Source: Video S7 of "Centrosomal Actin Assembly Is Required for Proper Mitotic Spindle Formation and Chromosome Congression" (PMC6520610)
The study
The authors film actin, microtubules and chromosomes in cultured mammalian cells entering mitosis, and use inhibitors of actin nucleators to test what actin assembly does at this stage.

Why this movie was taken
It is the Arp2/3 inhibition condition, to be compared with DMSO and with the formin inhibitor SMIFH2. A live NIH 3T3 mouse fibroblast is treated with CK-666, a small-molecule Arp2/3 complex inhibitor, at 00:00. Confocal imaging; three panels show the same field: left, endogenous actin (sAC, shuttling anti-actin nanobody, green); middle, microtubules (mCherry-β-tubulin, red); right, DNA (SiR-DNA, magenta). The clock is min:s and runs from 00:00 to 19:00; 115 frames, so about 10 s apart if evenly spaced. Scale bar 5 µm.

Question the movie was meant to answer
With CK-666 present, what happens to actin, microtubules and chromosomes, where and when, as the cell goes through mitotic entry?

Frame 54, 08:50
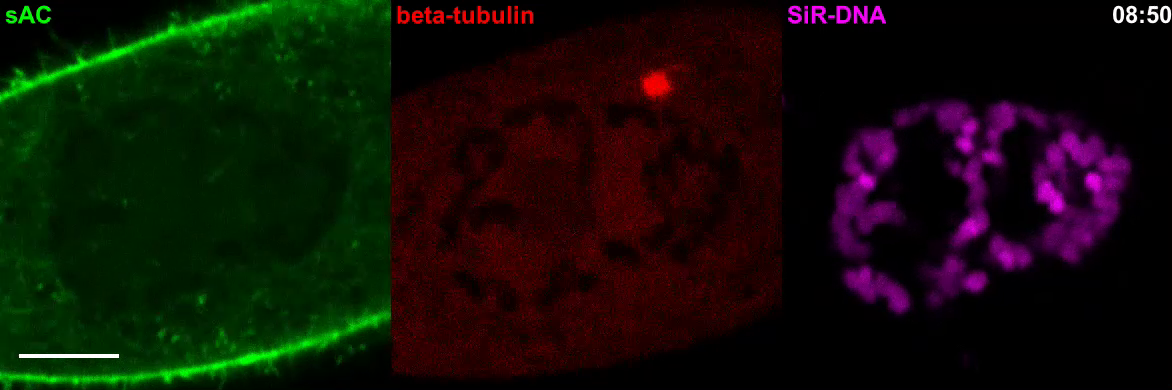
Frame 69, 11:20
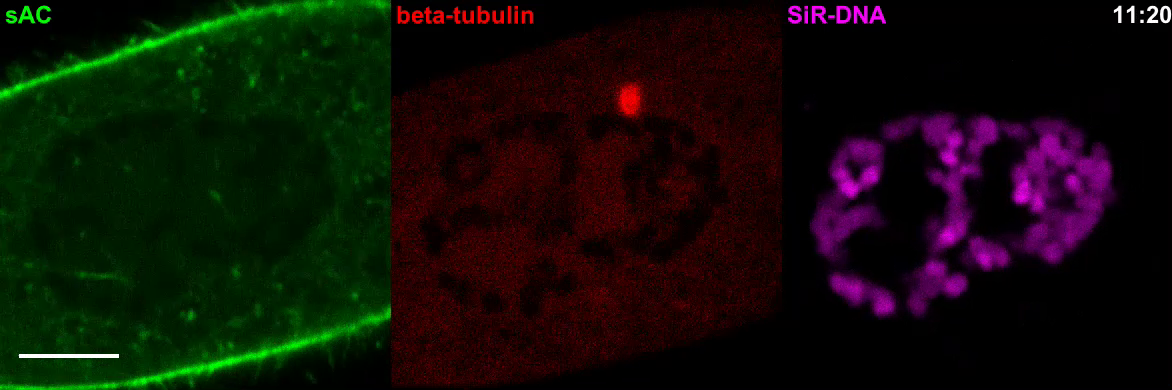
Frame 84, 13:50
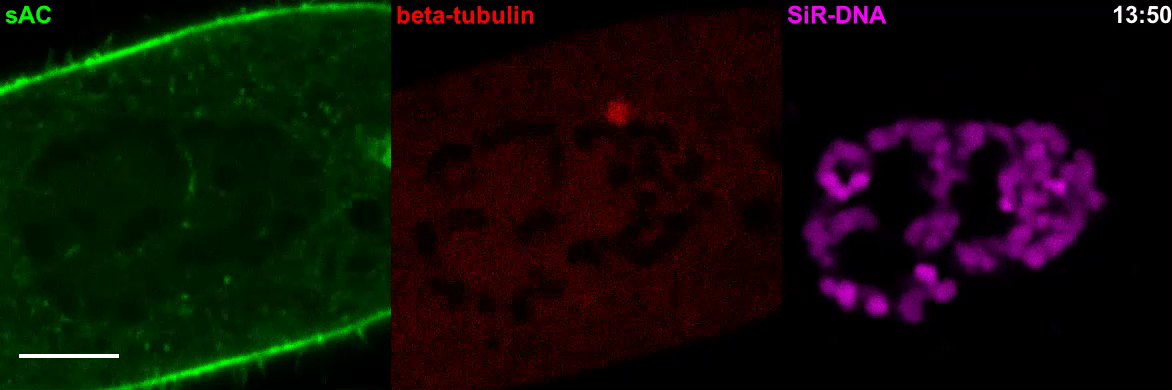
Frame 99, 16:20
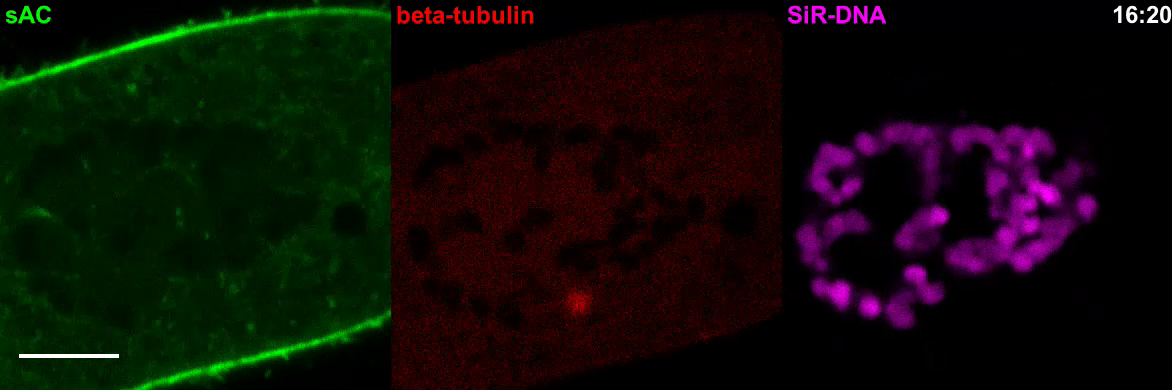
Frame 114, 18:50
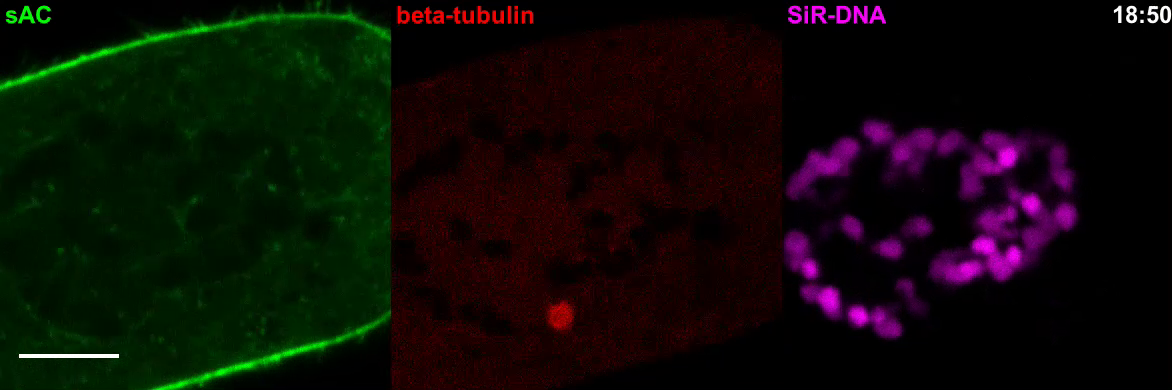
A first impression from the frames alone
The former nucleus stays tubulin-rich and actin-poor for over 12 minutes after its barrier fails. Seen: after 07:00 tubulin is higher inside than in the cytoplasm and sAC is lower, with a sharp edge that still moves with the chromosomes late in the movie. The two probes partition in opposite directions, so reduced volume alone does not explain both. Known: in other cells membranes around the spindle region exclude organelles and enrich soluble tubulin. Inference: a membrane or matrix boundary persists without a visible spindle, so spindle microtubules may not be needed to maintain it. Lower sAC could mean that actin-rich organelles and filament meshwork are kept out, or that free probe binds more in the cytoplasm.

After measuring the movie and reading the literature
Old nuclear space stays distinct in one cell
In one drug-treated dividing mouse cell with almost no spindle, the space of the former nucleus kept more tubulin and less actin probe than the surrounding cytoplasm for the last 12 minutes filmed, but why it does so was not tested.

What decides the mechanism could not be run: there is no membrane marker, inert tracer, non-binding nanobody or nocodazole movie. What follows is a measurement in one cell and an inferred cause.

Seen. In this CK-666 cell tubulin enters the nucleus around frames 33-40, overtakes the cytoplasm at 06:30, and stays 1.23-1.47-fold higher in 73 of 73 later frames. The actin nanobody, first nuclear-rich, drops below the cytoplasm at 06:50 and stays lower in 73 of 73 (0.76-0.95 raw). Both signs hold in all four quadrants. The actin deficit is diffuse and begins within about half a micrometre of the outer chromosomes.

Against. The tubulin edge is a small step plus a 1-2 um slope, not sharp. The zone drifts with the chromosomes over minutes, but short-term motion correlates only 0.27-0.34. The tubulin difference stays nearly constant while the signal bleaches, so part may be additive light. One round patch inside was below cytoplasmic tubulin at first.

Companion movies split the finding. Actin-probe depletion appears in 2 of 2 measured controls, S6 and S8, although it weakens at times, so it does not need CK-666. Tubulin excess appears in the one other CK-666 movie, S9, at about 13% falling to about 4%, with little boundary step. In S6 tubulin is about equal, and in S8 it is lower inside for most of the time; microtubules confound both. The pair together is clear in 0 of 2 controls.

Untested cause. The likeliest account is the known mitotic exclusion zone: envelope and ER remnants keep organelles and actin meshwork outside, leaving more room for tubulin inside, while a probe that binds actin stays outside with it. The nearest paper opened, PMC11222656, shows tubulin enrichment without microtubules in worm oocytes, finds volume exclusion sufficient, and lists fly and worm cases. Mammalian spindles lie in a membrane-free zone, and actomyosin on envelope remnants surrounds human chromosomes. Matrix binding and optical thickness remain rivals for tubulin.

Source paper. The text and Methods never mention it. Fig. 3B appears to show this cell, with slightly brighter tubulin inside the loops, uncommented.

Verdict. The intensity observation is confirmed for one cell. The interpretation is partly supported: persistence without a full spindle array is seen, whereas a membrane or matrix boundary, complete microtubule independence and selective actin exclusion are not tested. It is a new case of a known kind; what is left as new is only the paired opposite pattern, in one fibroblast.

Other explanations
1) Tubulin binding to a spindle matrix or Ran-dependent factor (about 15%, may coexist): explains tubulin, not sAC; no test here; proposed in fly and worm. 2) Optical thickness or an additive light term as the main source of the tubulin excess (about 15%): for, the 1-2 um slope, near-constant in-minus-out difference and weak S9; against, a step at the ring with a flat outside profile at frames 43-52 and the opposite sign of sAC. 3) Display scaling: cannot easily reverse the sign; can change the size. 4) Active exclusion or export of actin from the region: not distinguishable from sAC binding outside (about 5%). 5) Drug-specific effect: spoken against for sAC by S6 and S8 (2 of 2); untested for tubulin because controls put tubulin into microtubules. 6) Contractile actomyosin on envelope remnants as the boundary: known in human cells; no continuous shell seen in this cell, a partial perinuclear band is seen in DMSO.

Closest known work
Nearest paper opened: PMC11222656 (in part). Soluble tubulin concentrates in the nuclear volume after breakdown in C. elegans oocytes (about 1.2-fold in nocodazole), also tested with tetrameric GFP and unpolymerizable tubulin; organelle volume exclusion outside an ER envelope is judged sufficient. It lists Drosophila embryos 1.6-fold, S2 cells 1.5-fold, C. elegans embryos 2-fold, fly neuroblasts. Same: sign, size range and microtubule independence. Differs: invertebrate, no actin probe, real tracers and membrane markers. Left as new: one mouse fibroblast with the paired lower actin probe. PMC9066052 (opened in part): mammalian spindles lie in a membrane-free zone with a clear border; no soluble tubulin or actin data in passages read. PMC6634967 (opened in part): actomyosin on envelope remnants surrounds human chromosomes and chromosome volume shrinks without microtubules; differs: a shell, not interior partition. PMC5778756 (opened in part): HeLa tubulin dilutes 15-20% at barrier loss. PMC4555823 (Schweizer 2015): could not be opened, known only through citations. PMC4191959: not opened, search abstract only, F-actin ring around metaphase spindle.

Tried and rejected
Repeated or spliced frames: none. Hidden black-level cut in red: not supported, but the test is inconsistent across movies. sAC deficit only from filaments or puncta: rejected, 20th percentile also lower. CK-666 as the cause of sAC depletion: spoken against by 2 of 2 controls. Edge moving with chromosomes: only slow shared drift shown. DNA display bleed into red in S9: magenta subtracted; excess small and marginal late. Free-tubulin floor in controls: S6 rises from 0.75 to about 1.18 with shrinking areas; S8 is 0.61-0.80, against a tubulin excess, though cytoplasmic microtubules confound it. Nucleolar-patch trace: fixed position, not interpretable over time. Could not be run: ER/lamin markers, inert tracers, nocodazole, non-binding nanobody.

